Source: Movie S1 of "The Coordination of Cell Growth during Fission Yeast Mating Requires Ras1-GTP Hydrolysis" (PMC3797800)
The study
The authors ask how switching off the small GTPase Ras1, through GTP hydrolysis helped by its regulator Gap1, matters for the response of Schizosaccharomyces pombe to mating pheromone. They compare wild-type cells with cells lacking Gap1 or carrying mutant forms of Ras1.

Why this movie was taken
It is the wild-type reference for matching movies of the mutant strains. "Wild type" here means normal for Ras1 and Gap1; the reporter strains used carry lacZ in place of the pheromone-induced gene sxa2 and lack cyr1, which makes them responsive to pheromone and smaller at division. Cells sit on a 2% agarose pad of minimal medium with 10 µM pheromone at 29°C. Single bright-field panel, grey scale, with no fluorescent marker. One image every 15 min, 40 frames, so just under 10 h if none are missing; played at 5 frames per second. No clock or scale bar is visible in the two frames checked, and the delay between adding pheromone and the first frame is not stated.

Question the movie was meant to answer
How do the shape and growth of wild-type cells change over time in the presence of pheromone, if at all?

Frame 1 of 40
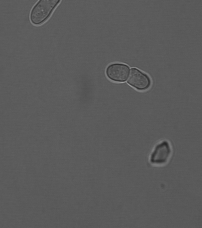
These fission yeast are rod-shaped cells that normally grow at their tips, split by a central septum and, when starved, prepare to mate. Since *sxa2* is typical of M cells, the pheromone is probably P-factor. From other work, its receptor acts through the Gα protein Gpa1 and, together with Ras1-GTP, drives the Byr2–Byr1–Spk1 MAP kinase cascade, leading to mating-gene expression and G1 arrest. Ras1 also acts through Scd1 on Cdc42, which directs growth to a mating projection. Gap1 helps Ras1 hydrolyse GTP, so it can limit the signal in time and perhaps in space. Losing *cyr1* removes cAMP, mimicking starvation, and losing *sxa2* spares the pheromone from degradation. The experiment asks what shape cells make when Ras1 can switch off normally.

Here the cells still have vegetative form. Two short sisters have just finished, or are finishing, division: they remain joined but bend at the septum, as the wall between them gives way. Their free ends are bluntly rounded, and the visible end of a longer neighbour is too, so no cell shows a projection yet. Pheromone signalling may already be under way, but bright field cannot show it. The angular, dark-edged body nearby is probably debris or a dead cell, not a pheromone-shaped one.

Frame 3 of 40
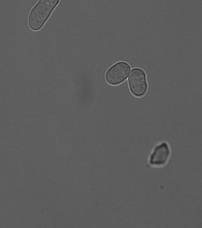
The sisters are completing separation. They have swung around one edge of the septum from a shallow bend to a sharp V, and their new ends, nearly flat at first, now bulge into domes while a small contact remains. In other work on fission yeast, the glucanases Agn1 and Eng1 digest the wall edging and the primary septum, and turgor then rounds the freed ends. Uneven digestion probably left one side as a hinge here. The sisters also look slightly longer, but much of that could come from this rounding rather than tip growth.

The longer neighbour's visible end has advanced further than the small shift of the field explains, so it is probably still growing at its tip, though sliding cannot be ruled out with its other end out of view. No tip has narrowed into a projection. The cells are therefore finishing a division already under way, and any pheromone response has not yet redirected growth visibly.

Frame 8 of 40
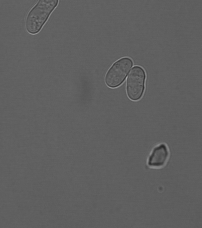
The sisters are now clearly growing as rods. Each has gained roughly a fifth or more in length over about 75 min while its width barely changed, which is more than rounding of the new ends could supply. This is polarised growth: in other work on fission yeast, Cdc42 at the tips directs actin cables, exocytosis and glucan synthesis there, so turgor lengthens the cell without widening it. The elongation is gradual, with no sudden jump. Which end contributes more is unclear, because the sisters also pivot at their contact, closing the V to a narrower angle.

All visible tips remain broad and round, so any pheromone signalling has not yet produced a projection. G1 arrest would not contradict this, since arrested cells can keep growing, but without nuclear markers arrest cannot be judged. The longer neighbour's visible end advances only slightly. Its cytoplasm looks coarser, possibly from more visible vacuoles, though focus could contribute.

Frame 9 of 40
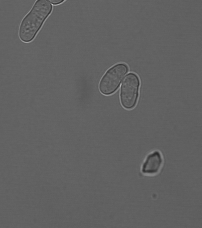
The sisters keep lengthening as rods, and growth now looks uneven between their ends. After allowing for the field shift, which moves the debris equally, the sister with its long axis more upright has pushed its free end out slightly, while its end beside the contact has barely moved. In other work, fission yeast grow first at the old end inherited from the mother, and its free end is that end, so this fits. Its partner seems to extend more at the contact end, but pivoting or sliding could mimic that, and one 15 min step is too little to settle it. Both stay blunt and similarly wide, so growth has not visibly narrowed into a mating projection.

The shift also reveals that the longer neighbour touches another cell at an angle, much like the sisters' V. They are probably siblings from a recent division, though that division was not seen. The neighbour's visible tip advances only marginally and remains round.

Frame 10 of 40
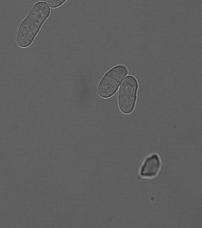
The cells are still elongating, and each gains mainly at one end. With the field shift removed, the upright sister's free end has advanced about 5% of the cell's length in 15 min, while its end at the contact has hardly moved. A faint shoulder on its side wall supports this: the wall beyond it has lengthened, as expected if new wall is inserted at the tip. The shoulder is probably a scar from an earlier division. Its partner lengthens less, by about 3%, and what it gains is at the septum-derived end beside the contact while its free end stays put. One small step is weak evidence, but it agrees with the contact-end growth suggested earlier.

The longer neighbour now shows both ends. Its free tip moves outward clearly while its contact with its presumed sibling stays in place, so tip growth explains this better than sliding.

The upright sister tapers slightly beyond the shoulder, but its tip is still blunt. This could be ordinary old-end growth or the start of pheromone-directed growth; shape alone cannot yet tell.

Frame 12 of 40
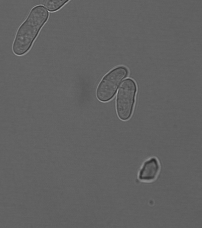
The cells keep extending from their ends at a steady pace, each gaining roughly 10% in length over 30 min. The upright sister's shoulder stays almost fixed relative to the debris, while its free old end gains about three times as much as its contact end. Its active zone is therefore mostly, though perhaps not only, the free old end.

Its partner does the opposite: its free end stays put while its septum-derived end pushes past the contact. Sliding would move both ends, so growth there is likelier. The sisters thus favour different ends, perhaps because Cdc42 and its exocytic machinery settled at different tips.

The longer neighbour extends mainly at its free tip. The growing ends are also becoming slimmer: just behind its tip each sister is now about a tenth or more narrower than it was soon after separation, while the older ends keep their width. The growth zone has therefore probably shrunk, which could be early pheromone-directed narrowing, but every tip remains a blunt dome and no septum is visible. Absence of a septum alone does not show G1 arrest.

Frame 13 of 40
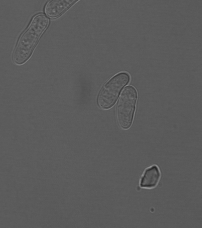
The cells continue slow, one-sided tip growth with no visible switch in programme. With the field shift removed, the upright sister's free old end advances about 3% of the cell's length while its end by the contact hardly moves. Its partner again extends at the septum-derived end, with its free end nearly fixed. This repeat strengthens the reading that the two sisters grow from different ends, probably because each keeps its Cdc42 and exocytic zone at one tip. The longer neighbour likewise pushes out its free tip while its junction with the presumed sibling holds.

The growing tips look slightly slimmer, but the focus has shifted, thinning the outlines and making the cytoplasm look coarser, so neither narrowing nor new vacuoles can be inferred. The same shift reveals a faint notch in the partner's side wall, perhaps an old division scar; no septum crosses the cell. All tips remain rounded, so about three hours into filming pheromone has produced no distinct projection.

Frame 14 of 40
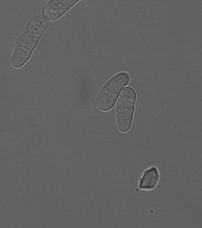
The cells keep the polarity they had, each adding wall mainly at one end, so any pheromone signal has not visibly moved the growth site. With the field shift removed, the upright sister's free old end advances about 4% of the cell's length while its contact end stays put. Its partner again pushes out chiefly at the septum-derived end, with a smaller, uncertain gain at the free end. The longer neighbour's free tip advances by a similar fraction while its junction holds.

The growth zones have thus persisted over several intervals. Probably Cdc42 stays clustered at one tip, where exocytosis and glucan synthesis sustain it, rather than wandering between sites.

The outlines are sharper now, and the upright sister's taper beyond its shoulder remains, so that slimming is probably real, not just focus. It is gradual and ends in a broad dome, which could be early pheromone-directed narrowing or simply a slimmer vegetative tip. The cytoplasm looks smoother again, which favours focus over new vacuoles as the cause of its earlier coarseness. No septum or distinct projection is visible.

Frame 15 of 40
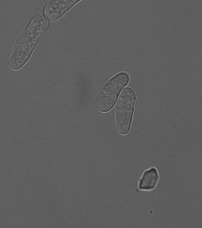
The sisters keep building wall at the ends they already favoured, with no sign that pheromone has moved a growth site. With the field shift removed, the upright sister's free old end advances about 3-4% of the cell's length in 15 min while the contact end holds, so its tapered segment lengthens behind a still rounded dome. The longer neighbour's free tip also advances, by roughly 2%. The partner gains about 2-3%, mostly at its septum-derived end; any gain at the broad end is no larger than the focus uncertainty, so its preference stands.

A faint band now crosses the upright sister at the shoulder, near mid-cell. Because it meets the shoulder and appears as focus shifts, it is probably the ring-shaped scar seen through the wall. A new septum would also sit mid-cell, however, so it cannot be excluded; if this is one, the band should soon become a sharp line, and the cell would not have been held in G1. No tip has formed a distinct projection.

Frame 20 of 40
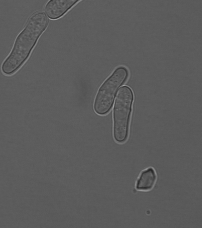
The sisters are now extending slim segments of steady width, so the pheromone response may be shaping growth. The narrowing had already begun by about 2.75 h; since then the new wall just behind each growing tip has held a width about a fifth less than the cells had after separating, as expected if the growth zone has settled at a smaller size. With the field shift removed, the upright sister's free end has advanced by roughly a sixth of the cell's length over this interval, while the wall on the contact side of its shoulder has barely lengthened. In other work, Cdc42 clustered under Ras1–Scd1 directs such growth, but a slim vegetative tip remains possible.

The partner gains mostly at its septum-derived end, which is equally slim. The longer neighbour's free tip extends along a slightly bent course.

The upright sister's band sharpens briefly and then fades with focus, so it is a scar rather than a septum. No division more than four hours after the sisters separated fits G1 arrest, though slow cycling could also explain it. One image in this interval repeats the one before it, so the exact rate is uncertain.

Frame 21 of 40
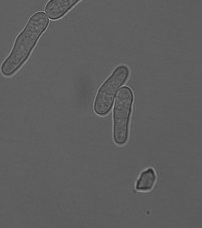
The sisters keep building the same slim extensions, and nothing in this 15 min step suggests their growth sites have moved. With the slight field shift removed, the upright sister's free end advances about 3% of the cell's length while its contact end and shoulder hold. The partner's septum-derived end advances by a similar fraction while its other end stays put. The longer neighbour's free tip gains a little less, and its junction stays fixed. Some of the apparent gain could be focus, because the growing ends have thicker outlines here.

Each sister now has a broad, older, nearly static end and a slimmer, growing one. This shape would arise if a smaller Cdc42 and exocytic zone stays at one tip while the wall already laid down keeps its width. That fits a gradual pheromone-directed projection, but the blunt domes do not rule out slim vegetative growth. No septum has appeared, so these cells are still lengthening without dividing.

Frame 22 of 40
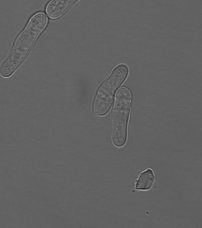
The cells keep lengthening from the same sites, still without dividing. With the field shift removed, the upright sister's free end advances about 3-4% of the cell's length while its contact end stays put, and the longer neighbour's free tip also gains. The partner extends at its slim septum-derived end; any gain at its broad end is uncertain because the focus has changed.

That focus brings out surface bands which look like division scars and may record past growth. The upright sister has one at the old shoulder and another just behind its septum-derived dome. If the latter is its birth scar, that end has added little wall. The partner's band lies near mid-cell, at the base of its slim segment, as expected if it has grown mostly from the septum-derived end. None is a sharp line, so no septum is evident.

The tips remain round, so pheromone-directed shaping is still gradual at most.

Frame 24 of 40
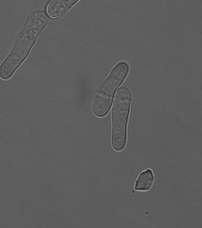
The sisters are still channelling wall growth into the slim segments they already have, at an unchanged pace. With the field shift removed, the upright sister's free old end advances about 6-7% of the cell's length in 30 min while its contact end stays put. The partner's septum-derived end gains roughly 4-5%, and any change at its broad end is too small to separate from focus. The longer neighbour's free tip also advances while its junction holds.

The partner's band stays near the broad end as the slim segment lengthens beyond it, and it fades and returns with focus. It therefore behaves as a scar fixed in old wall, not as a septum.

No septum is evident after nearly six hours. Because loss of *cyr1* makes cells divide at a smaller size, continued lengthening without division modestly favours pheromone-induced G1 arrest over slow cycling. The tips remain broad domes, so Cdc42 probably still drives a persistent, only slightly narrowed growth zone.

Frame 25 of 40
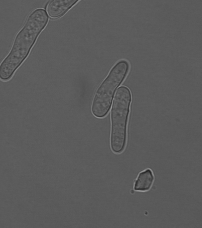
The sisters continue the same one-ended growth, with no change in growth site or division state. The upright sister's free old end advances about 3-4% of the cell's length, while its contact end stays put. Two small notches in its side wall remain close to that end, as expected of division scars in old wall beyond the growth zone. The partner's septum-derived end gains about 2-3%; any gain at its broad end is no larger than the focus change. The longer neighbour's free tip advances slightly.

The partner's bright band has faded to a faint wall mark within 15 min. A septum would be expected to remain and mature, so this strengthens the scar reading and leaves no sign of division.

The growing ends keep their slim width and rounded domes. Probably a stable Cdc42 zone is still delivering wall there, which fits a gradual pheromone response during G1 arrest, although slim vegetative growth remains possible without cell-cycle or polarity markers.

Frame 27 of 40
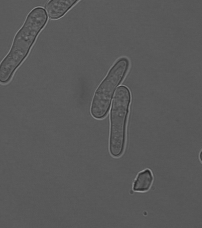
The sisters keep lengthening from the same ends. With the small field shift removed, each slim tip advances roughly 5% of its cell's length in 30 min, over both 15 min steps, while the broad ends move little. The partner's slim segment now tapers more clearly toward its tip, so its growth zone may be shrinking as Cdc42 and exocytosis concentrate there. That suits pheromone-directed shaping, although the growing ends' thick outlines suggest a different focal plane, which could exaggerate the narrowing.

The slim segments also look smoother than the granular broad halves. Vacuoles and other organelles may be held back in older cytoplasm, but focus could again contribute.

The longer neighbour's free tip advances, keeping a gently wavy course. A rounded end, probably of an unseen cell, appears at the opposite side of the field and within 15 min moves along that edge several times faster than any tip here grows. It is therefore being pushed or swung, not growing into view. No septum is evident, so prolonged growth without division still favours G1 arrest.

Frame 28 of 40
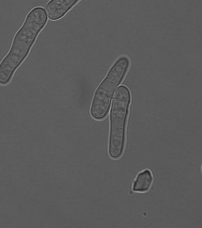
The sisters keep growing from the same slim ends, with no change of growth site and no maturing septum. Each slim tip advances only about 1-2% of its cell's length while the opposite end holds. That is a little less than in recent intervals, but the tips lie in slightly different focus, so it is not evidence of slowing. The longer neighbour's free tip barely moves and is starting to leave the field.

The partner's faint cross-band has returned at the base of its slim segment, where new growth meets old wall, again behaving as a scar. The slim segments look granular now, so the smoothness I noted at frame 27 was probably focus rather than exclusion of organelles.

The rounded end at the edge of the field has moved on by a similar jump, about three-quarters of a cell width, and partly withdrawn. Fission yeast do not crawl, so an unseen neighbour's growth or separation probably displaced it.

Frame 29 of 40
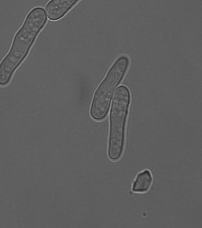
The sisters keep building wall at the same slim ends, with neither division nor a shift of growth site. With the small field shift removed, both the upright sister's free end and the partner's septum-derived end advance about 2% of cell length, while their broad ends barely move. Growth continuing at both tips supports blaming focus, rather than arrest of extension, for the small gain at frame 28.

The partner's cross-band has faded again, as a scar would but a maturing septum would not. The upright sister and the longer neighbour each have one smoother patch near mid-cell in both frames, probably the nucleus pushing granular organelles aside. A single nucleus without a septum fits G1 arrest, but would equally fit G2, so it cannot settle the question.

The cell end at the field's edge has now gone, against the direction of the field shift, so it was truly displaced, probably by unseen neighbours.

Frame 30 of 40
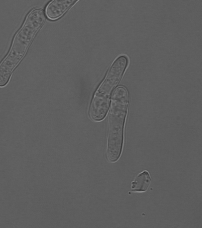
The sisters show no clear change of growth programme here. A strong focus shift has altered every outline, so only a small extension at most can be credited. With the field shift removed, the upright sister's slim free end lies about 2-3% of its length further out, matching its recent pace. Its contact end may also lie slightly further beyond the nearest wall scar than it did half an hour ago, but by no more than focus could explain. The partner's slim end has hardly moved, and its broad end appears displaced by a similar small amount, so neither change can be called growth. The longer neighbour's free tip now lies at the edge of the field, so its growth can no longer be followed.

The new focal plane returns the partner's cross-band and the upright sister's band behind its septum-derived dome, again as expected of scars in the old wall; neither has become a continuous septum. The smoother mid-cell patches in the upright sister and the longer neighbour persist although the surrounding granules have reversed contrast, which strengthens the nucleus reading. Over seven hours without division still favours G1 arrest, probably with Cdc42 held mainly at the slim tips.

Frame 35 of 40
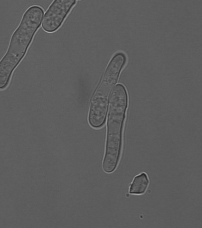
The upright sister now grows from both ends, while its partner still grows from one. The scar behind the upright sister's septum-derived dome keeps its distance from the mid-cell shoulder, but the dome beyond it lengthens by about 7% of the cell's length in 75 min, close to the roughly 9% added at the slim free end. Sliding cannot stretch wall between a scar and its tip, so a second growth zone, probably with its own Cdc42, has started there. In other work, such new-end take-off needs completed DNA replication and sufficient size (PMC4737401), and G1-arrested cells stay one-ended (PMC13334187). This sister has therefore probably left G1, although a second pheromone-driven site is possible.

The partner lengthens by about 10%. Its broad end moves, but its wall scar moves almost equally, so the cell probably slid backward while growth stayed at the slim tip. Both sisters keep a long, blunt extension on a broader old body, a pheromone-like shape.

The neighbour's junction, which I had treated as fixed, gives way. The presumed sibling's end shifts past it abruptly in the last 15 min, too suddenly for tip growth, so growth-built pressure probably overcame their adhesion. No continuous septum appears after about 8.5 h.

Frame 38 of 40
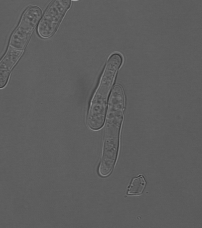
The longer neighbour is now dividing, the first sign in this movie of a cell completing a new cycle. A thin line crosses its whole width near mid-cell after about 9 h of filming, absent 15 min earlier. It is still there in the current frame even though focus has reversed its contrast along with the outlines, so it is very probably a septum rather than a scar. In other work on fission yeast, the actomyosin ring guides septum synthesis after mitosis. This cell has therefore probably passed S phase and mitosis: it may never have arrested, or it has recovered. Recovery would fit this reporter background, in which the G1 fraction peaks about 8 h into 10 µM pheromone and cells resume division after roughly 10-12 h (PMC3701009).

The sisters now differ in pace. The partner, which had extended steadily until 8.5 h, adds less than 1% in 45 min, so its tip growth has nearly stopped. The upright sister goes on extending by about 2% per step until 9 h, at both ends; after that focus hides any change. In other work volume growth slows during mitosis and cytokinesis (PMC8221806), so the partner may be nearing division, but its cross-band lies at the old scar and neither sister shows a new septum. The neighbour's presumed sibling slides further past it, which fits their lost adhesion.

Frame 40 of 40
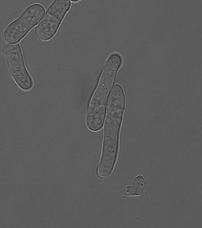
The longer neighbour completes its division, and its presumed sibling appears to follow, so these cells can still cycle after almost 10 h of filming. The line seen in the neighbour at frame 38 was a true septum: within 15 min the daughters bend there, then swing into a V with rounded new ends, still touching. Turgor probably snapped them apart as glucanases digested the wall unevenly, as inferred for the sisters. The sibling gains a sharp line across its full width in the last 15 min, very probably a septum, though no later frame confirms it.

The sisters barely extend and keep blunt, slim tips. Their bands match old scars, so neither is visibly dividing. The upright sister is now about as long as the neighbour was at division, and roughly four times its own starting length.

Overall, the wild-type cells built long, slimmed extensions, mainly from one end, and then slowed or divided. Long blunt tubes are what pheromone produces in cells of this background, and they later desensitise and resume division (PMC3701009). A response that fades therefore fits better than no response, though bright field cannot show signalling and Gap1's part in any fading is a guess.

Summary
Fission yeast grow at their tips, where Cdc42 directs exocytosis and wall synthesis. From other work, pheromone signalling through Ras1 drives mating-gene expression, G1 arrest and polarised growth, while Gap1 limits Ras1-GTP.

At the start, two short sisters finish separating (0-0.5 h). They then lengthen steadily, each mainly from one end from about 2-3 h. Their growing ends slim from about 2.75 h and by 3.75 h have settled at about a fifth less than the starting width, giving blunt, nearly parallel-sided extensions on broader old bodies. From about 7.25 h the first sister also grows at its septum-derived end. The other nearly stops extending at 8.5 h. By 9.75 h the sisters are about four and more than three times their starting length, without a persistent septum. A longer neighbour also grows at one tip, forms a septum at about 9 h and separates soon after. Its presumed sibling gains a septum at 9.75 h. One image is repeated at about 4 h, so later times could be 15 min too long.

Division was clearly delayed: both sisters outgrew the combined length at which they were born. The cell-cycle stage is not shown, but early G1 arrest followed by recovery fits.

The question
Wild-type cells change from short, rounded rods to long, slimmed cells that extend mainly from one end. Growth is gradual and tips stay blunt and intact. Cells lacking Gap1, in the matching movie, instead form several tips, swell and lyse. Frames 1, 12, 21, 28, 35 and 40 show the progression; frames 38 and 40 show that division can resume.

The movie answers the descriptive question clearly for these few cells. The shape fits a pheromone response: the same reporter background is known to make long conjugation tubes in 10 µM pheromone (PMC3701009), and wild-type cells in the CRIB-GFP movie make similar slim extensions with active Cdc42 at one tip. Yet there is no untreated control or signalling marker here, and the timing of pheromone addition is unknown. The movie cannot by itself show what Gap1 or Ras1-GTP hydrolysis contributes.

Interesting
1. The neighbour divides at roughly twice the combined length of the sisters at frame 1. Pheromone may delay the cycle, after which cells recover oversized; in this background G1 cells peak near 8 h and division resumes after about 10-12 h (PMC3701009). The delay is fairly certain, its cause moderately so. Test: DNA content and a septum marker with and without pheromone, including washout.

2. One sister grows first at its old end, the other at its septum-derived end. In the wild-type CRIB-GFP movie two sisters both extend from septum-derived ends, so pheromone may loosen the usual old-end preference, or contact may bias it. The first sister's late second growing end suggests exit from G1, since G1-arrested cells stay one-ended (PMC13334187). The pattern is fairly certain for this pair, its meaning uncertain. Test: birth-scar staining, a Cdc42-GTP reporter and a replication marker in many pairs, touching or isolated.

3. The neighbour's daughters are about equal despite one-ended growth, and a smooth patch, probably the nucleus, sat near mid-cell earlier. The nucleus may be re-centred as the tip extends, which in other work depends on microtubules. Equal division is clear, the mechanism a guess. Test: nuclear and tubulin markers, with microtubule depolymerisation.

